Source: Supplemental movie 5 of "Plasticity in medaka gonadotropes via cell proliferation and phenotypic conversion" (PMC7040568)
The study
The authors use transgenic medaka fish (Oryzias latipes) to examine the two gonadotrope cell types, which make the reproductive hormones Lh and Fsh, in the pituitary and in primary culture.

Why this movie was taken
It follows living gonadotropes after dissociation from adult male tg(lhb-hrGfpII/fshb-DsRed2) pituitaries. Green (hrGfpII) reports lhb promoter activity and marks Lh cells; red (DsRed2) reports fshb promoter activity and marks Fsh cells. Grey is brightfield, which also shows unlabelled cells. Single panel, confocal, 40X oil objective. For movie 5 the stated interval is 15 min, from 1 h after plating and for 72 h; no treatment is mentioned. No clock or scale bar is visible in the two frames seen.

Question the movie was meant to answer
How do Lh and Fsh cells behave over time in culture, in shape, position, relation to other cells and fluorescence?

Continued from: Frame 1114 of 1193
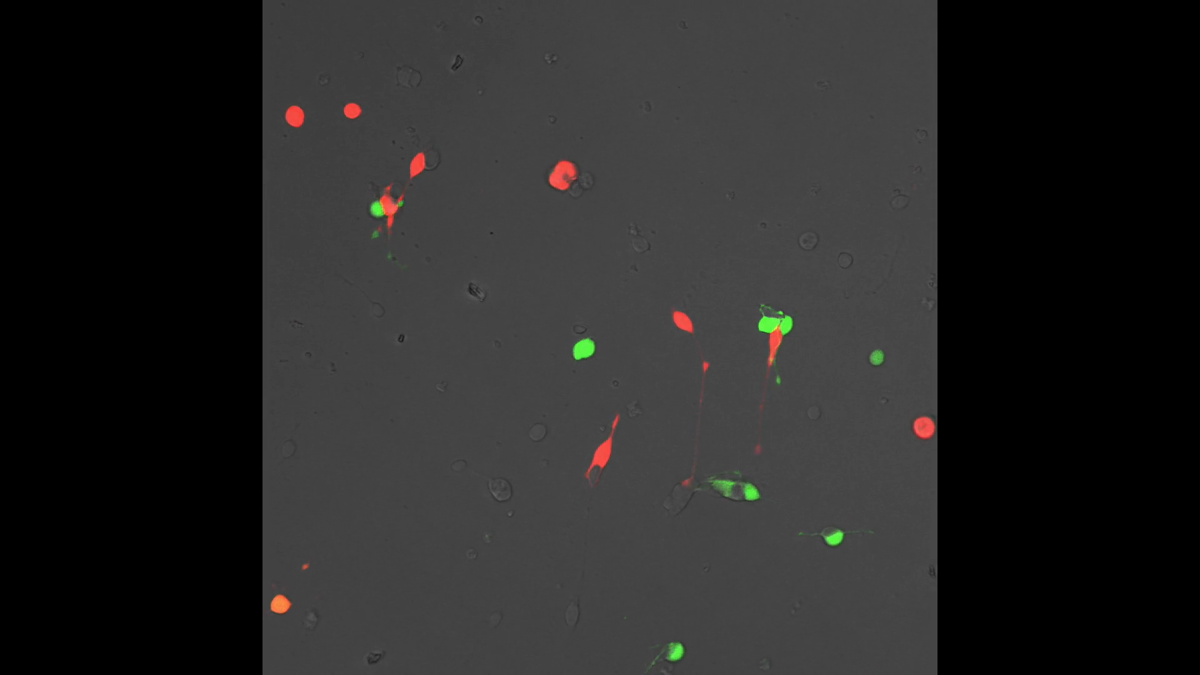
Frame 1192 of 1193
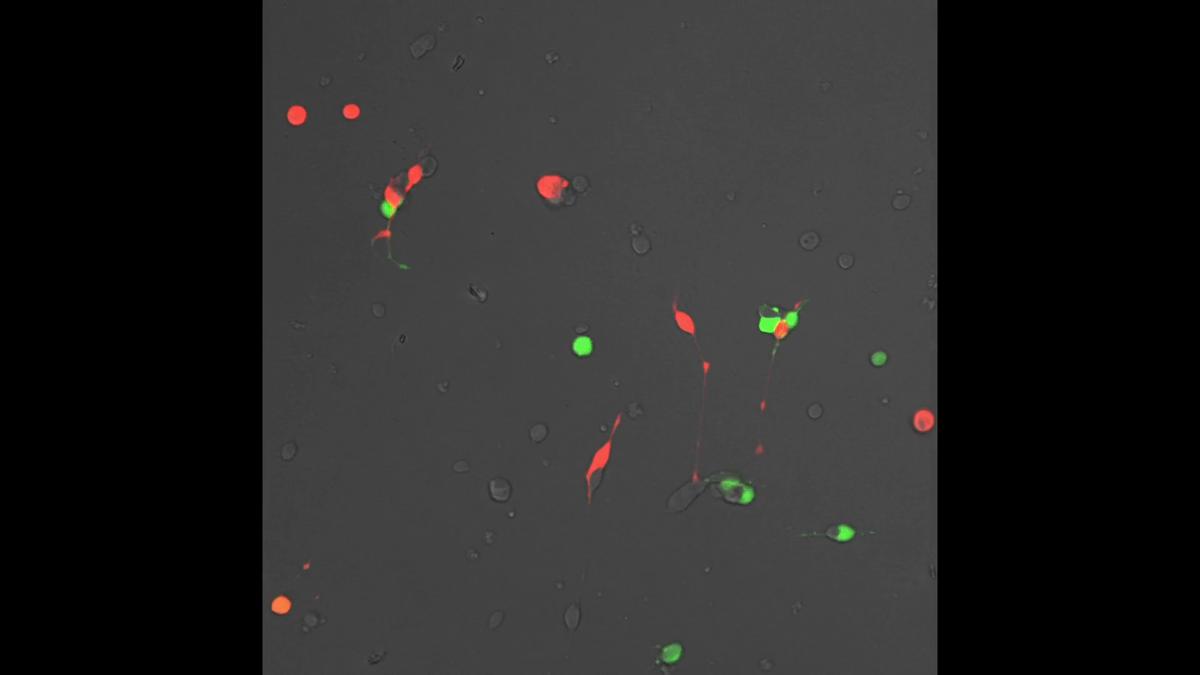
The Fsh–Lh pair now becomes a chain as a second Fsh cell joins it. That cell stretches towards the pair until, late on, the two Fsh bodies meet beside unlabelled cells. The Lh cell meanwhile swivels from the Fsh cell's side to beneath it, in line with its own thin strand, so tension along the strand may turn it. The lower Fsh arm lengthens and branches beside that strand, probably using it as a track.

The Fsh cell wedged between the curved Lh cell and its partner rounds up first, then late on pushes a new process past them, so body contact does not end exploration. Another long-armed Fsh cell also sprouts from its opposite end. The two lower Lh cells compact around their unlabelled neighbour again, making their stretching temporary. The bottom Lh cell loses its visible arm and dims late, perhaps through detachment or focus. After long culture, networks are still forming, with no clear reporter switching.

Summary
Gonadotropes removed from their tissue rebuild contacts by exploring with processes, anchoring some, and then moving their bodies along them. Probably actin drives outgrowth and actomyosin shortens anchored arms, but neither was measured. The movie holds about 398 images, each shown for three frames. Times assume these span the stated 72 h, about 11 min apart; at the stated 15 min interval the recording would last about 99 h and every time would be 1.4 times later.

Most cells begin rounded, some with short processes. Within about 4 h (frame 64), Lh and Fsh cells extend and retract processes; by about 13 h (frame 214), many carry long arms and several Lh cells are linked. From about 21-28 h, an Lh cell slides along an Fsh arm and stays against the Fsh body, while two other Lh cells close together. By 37 h (frame 607), cells wrap unlabelled neighbours, mostly temporarily. At about 65-67 h, an Fsh cell pulls itself between two Lh cells, and by 72 h a second Fsh cell joins the Fsh-Lh pair. Several cells end rounded with few or no visible arms, so spreading is reversible.

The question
The movie answers this clearly for shape, position and contacts, less fully for fluorescence. Both types sprout, retract, move and contact Lh, Fsh and unlabelled cells (frames 1, 214, 607, 1192). Fsh-Lh contacts last many hours (frames 460-1192), but adhesion and signalling are untested. Unlabelled cells also link and draw together, so the behaviour is not gonadotrope-specific.

Nearly all cells keep one reporter. The exception is the edge Fsh cell, which gains hrGfpII from about 14 h (frame 225), holds a plateau, rises again after about 34 h (frame 570) and levels off near frame 720 at about nine times its starting level. Its DsRed2 stays strong, and no other Fsh cell shows such a gain. In the companion Gnrh1-treated movie at least four Fsh cells gain hrGfpII; here it is one of about a dozen. Total hrGfpII area falls by nearly half from its early peak, but two lost cells, rounding and focus changes prevent reading this as lower lhb activity.

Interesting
1. The edge Fsh cell probably activates lhb while retaining stable DsRed2, without added Gnrh1 if this is the untreated culture. Cells expressing both lhb and fshb exist in the medaka pituitary (PMC8419251). Confidence is high for the signal, low for full conversion. Following the cell, then lhb/fshb in situ hybridisation and hormone staining, would test this.

2. Two Lh cells come together (frames 214-607), elongate as one body (775) and finish as one apparent round cell (1192). Their combined projected area falls by about 40%, to about that of the larger cell alone. Fusion, tight stacking or loss of one cell could explain this; confidence in fusion is low. Confocal stacks with membrane and nuclear labels, or mixing differently labelled Lh cells, would distinguish them.

3. Lh and unlabelled cells travel along Fsh arms to Fsh bodies (frames 346-460, 607-649). In earlier medaka cultures, bridges between Lh cells shortened until the bodies met, but bridges to non-Lh cells were rare (PMC7842944), so this use of Fsh arms is notable. They may be adhesive tracks that help assemble mixed networks; confidence is moderate. Cutting arms by laser, blocking cadherins or inhibiting myosin should separate track use from pulling.

